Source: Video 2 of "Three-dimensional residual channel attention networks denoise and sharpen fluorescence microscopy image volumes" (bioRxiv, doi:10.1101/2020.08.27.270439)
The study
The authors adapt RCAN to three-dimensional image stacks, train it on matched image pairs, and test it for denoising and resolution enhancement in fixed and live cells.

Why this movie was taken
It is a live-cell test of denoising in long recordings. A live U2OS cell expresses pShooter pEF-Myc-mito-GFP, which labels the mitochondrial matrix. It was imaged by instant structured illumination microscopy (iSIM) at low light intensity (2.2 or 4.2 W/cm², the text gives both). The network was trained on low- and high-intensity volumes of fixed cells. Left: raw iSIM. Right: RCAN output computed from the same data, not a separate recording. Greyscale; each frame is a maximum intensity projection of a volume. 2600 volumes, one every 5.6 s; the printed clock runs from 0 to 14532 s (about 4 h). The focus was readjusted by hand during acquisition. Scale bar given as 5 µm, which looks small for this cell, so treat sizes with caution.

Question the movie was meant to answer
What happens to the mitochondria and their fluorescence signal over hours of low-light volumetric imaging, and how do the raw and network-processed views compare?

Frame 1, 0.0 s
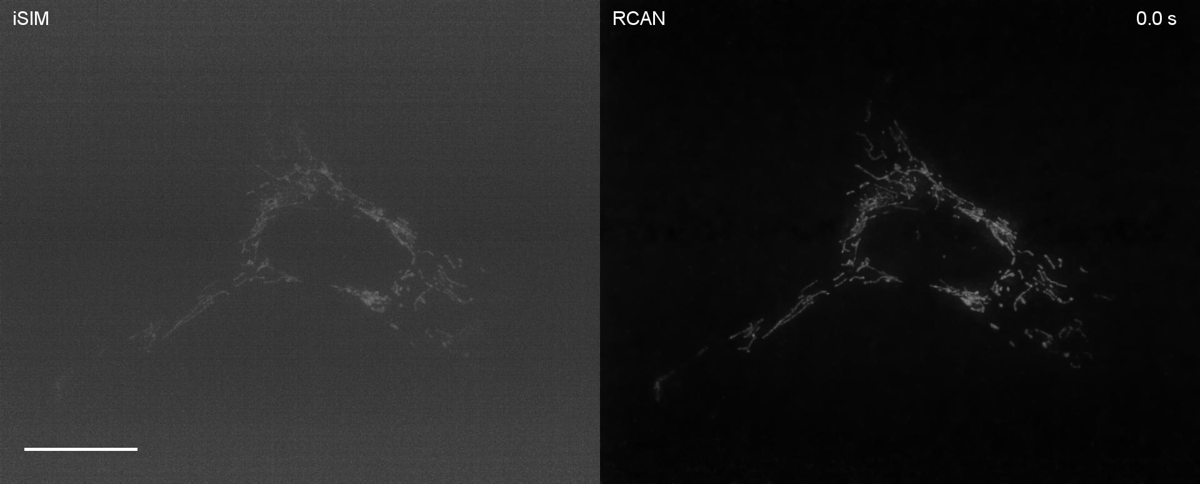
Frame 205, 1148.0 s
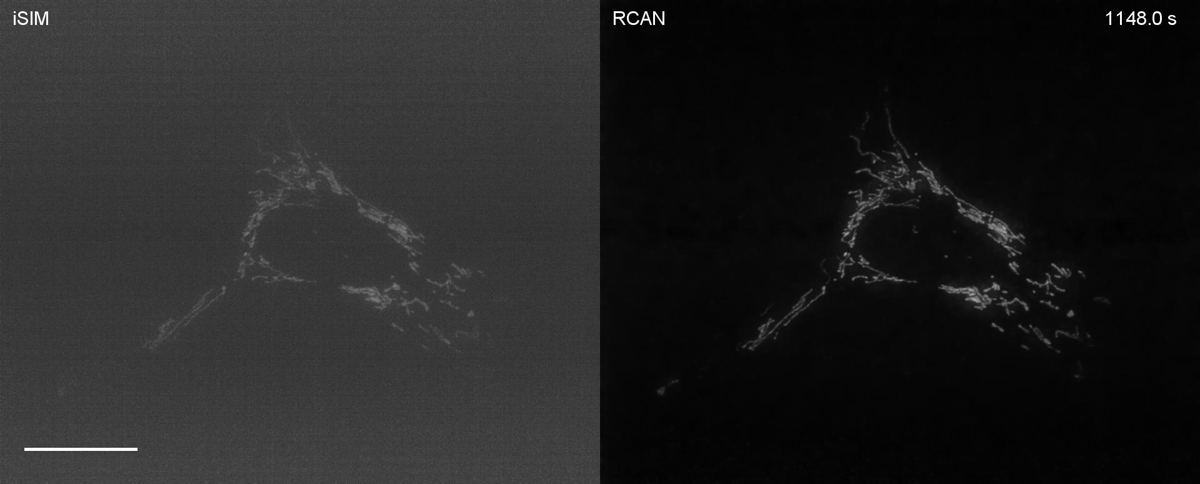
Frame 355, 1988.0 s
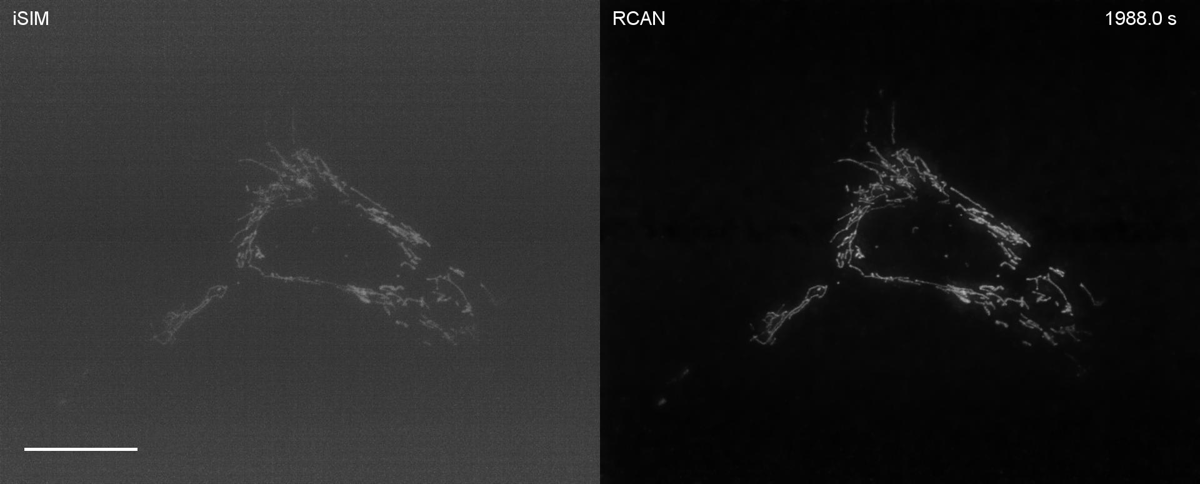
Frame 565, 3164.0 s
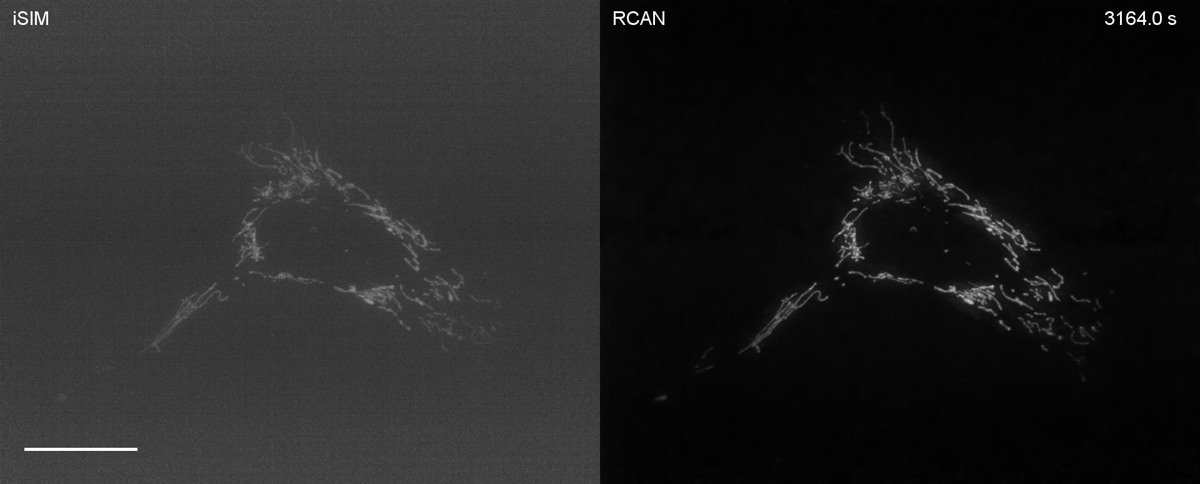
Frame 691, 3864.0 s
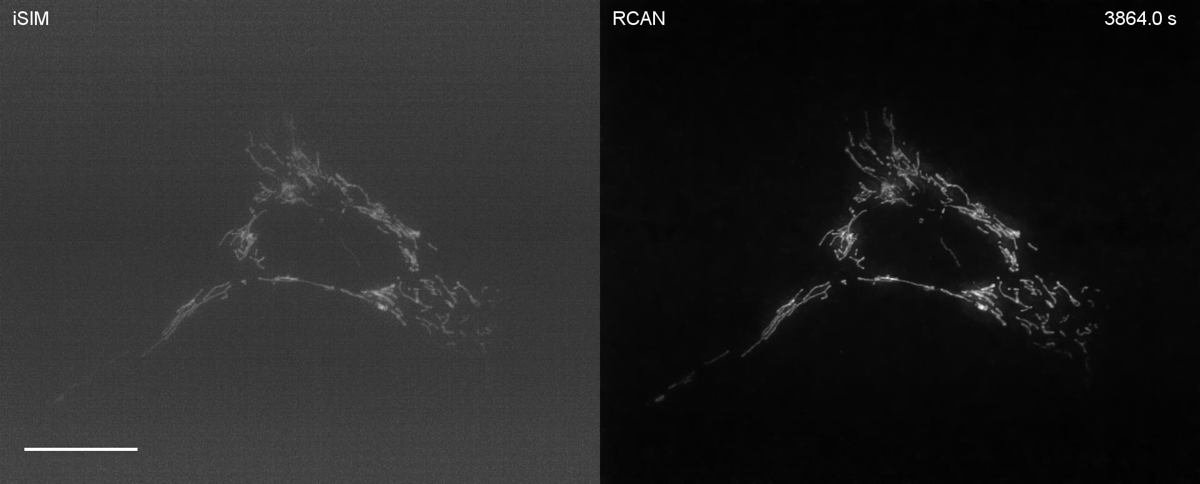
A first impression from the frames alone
Matrix GFP rises about 2.5-fold for nearly three hours under continuous imaging, then turns over. Repeated illumination should bleach the reporter. The notes instead record a smooth rise in every region against a constant empty background, a plateau near 10000 s, then a fall of about 17%. Refocusing should act in steps and does not easily explain this. Supply outpacing bleaching until expression fades is the likeliest cause. Slow chromophore maturation, recovery from bleaching before the recording, a changing matrix environment or slow focus drift remain open. The turnover could mark the time when light dose begins to exceed supply.

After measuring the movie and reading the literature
Mitochondrial GFP brightens, then dims, during four-hour imaging
In one cell filmed for four hours in very dim light, the green protein inside mitochondria roughly doubles in brightness over 2.7 hours and then fades by about 13-15%; the paper already plots this, and a slowing supply of newly fluorescent protein is the likeliest but untested cause.

What is untested comes first. No cycloheximide, unlit neighbour, volume sum, focus log or record of earlier light is available, so the cause is inferred. The count is small: the rise appears in 2 of 2 low-light mito-GFP cells, the turnover in one.

The reporter is GFP imported into the mitochondrial matrix, in a cell transfected one to two days before imaging. Continuous light should destroy it. Instead, raw mitochondrial signal above local background goes from 18 to 42 grey levels, peaks at 9576 s and ends at 35.5. Noise in maximum projections hides weak signal; correcting for it leaves about a twofold rise and a 13% fall. Background is steady. Five of five sampled refocus spikes leave no clear lasting step. At equal brightness the falling phase is no blurrier than the rising phase in the network view, 3 of 3 pairs, though a raw index is mixed. Against this, sharpness improves during the rise, so some focus gain there cannot be excluded. All five regions rise. Four of five then fall; the top gains another 11%, so movement or tilt also contributes.

In Video 3 the raw signal climbs 4.2-fold, about 2.7-fold corrected, in 25 minutes, while mApple-LAMP1 loses 29%. The high-power cell only fades, losing 18% in its first volume, a dose of roughly 86-164 low-power volumes. Light itself is therefore an unlikely cause of the rise.

Scaling the paper's high-power bleaching linearly predicts a loss time constant of 4850 to 9250 s at low power. Bleaching should then be substantial, and replaced. Constant supply would give a plateau, not a fall; fits with these losses need weakening supply. But my unsaturated Video 1 pixels halve by volume 4 rather than 7, which shortens the loss time, and near 2500 s a poorer fit with almost constant supply results. Implied supply also rises before it falls. Weakening supply is about even odds.

The source of supply is open. Video 3 is fast for steady synthesis, and both traces extrapolate to zero before recording, so replenishment after bleaching during cell finding, or a maturing pool, may contribute.

The paper has the finding. Its text reports 'an apparent increase in fluorescence signal' and invokes protein synthesis; Fig. 1e plots the raw rise and later sag. PMC5775383 shows GFP rising in transfected single cells. What is left is a caveat: 'no detectable photobleaching' may mean masked bleaching. The network view in these movies also flattens the trend, although Fig. 1e does not show that.

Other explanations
Probabilities overlap; several may act together.
1. Replenishment or dark-state return after bleaching while the cell was being found: about 40% as contributor. For: both traces point back to zero before recording, about 2800-3650 s (main) and 260-490 s (Video 3). Against: no record of earlier light; main-movie intercept is long before recording.
2. Maturation of a waiting immature pool: about 20%. For: saturating rise then fall. Against: time constants differ about fivefold, 3300-4300 s against 680 s, for the same plasmid and cell line (not noise-corrected).
3. Light-driven brightening: about 8%. Against: Video 1 falls at once. Not excluded: conversion completed before its first volume, or failure of dose scaling. Also against a clean test: 8.5% of Video 1 pixels start saturated, and 7.6% of tested pixels were brighter at volume 1, which movement could explain.
4. Focus or tilt drift: about 12% for the rise, 15% for part of the fall. For: sharpness improves during the rise in both cells (main; Video 3 RCAN); regions differ. Against: no lasting steps, matched-brightness test, dim but sharp mitochondria at the start of Video 3, mApple falling in the same cell.
5. Mitochondrial movement: explains regional differences, including the rising top; not the whole-cell fall of about 12%.
6. Display or codec scaling: under 3% for raw, as background and noise are steady.
7. Matrix pH or light damage: about 5%; untested.

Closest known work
Nearest: the source preprint (opened), same cell, same curve, and protein synthesis already invoked. Left over: the unremarked turnover, plotted but not discussed, and the inference that bleaching is masked.
PMC5775383 (opened, passages): most single transiently transfected CHO cells show linearly rising GFP. Same: transient expression raises GFP during imaging. Differs: images every two hours, no mitochondrial reporter, no balance with bleaching.
PMC6829896 (opened, passages): EGFP and EYFP bleaching and redding under blue light of 2-3 W/cm2; relevant photochemistry, not this curve.
PMC11303381 (opened, passages): denoising network trained on iSIM data; no fluorescence rise in the passages read.
PMC5615068 (search result only): fluorogen renewal lowers apparent bleaching, a conceptual parallel.

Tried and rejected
Whole-cell mean minus ring gave 4.8-fold; too dependent on baseline. A polynomial background left a spatial residual of 7.7 grey, so local contrast was used. Constant-supply fits miss the fall. Free fits of supply and loss were degenerate, both about 10350 s. Video 1 thresholds failed at first and were redone on unsaturated pixels. The claim that Video 3 rises 23% per minute from 263 s before recording was narrowed after noise correction to 12-13% per minute and 460-490 s. The claim that the network hides trends in general was narrowed to these two movies. Videos 10 and 12 are too short and variable to be real controls.

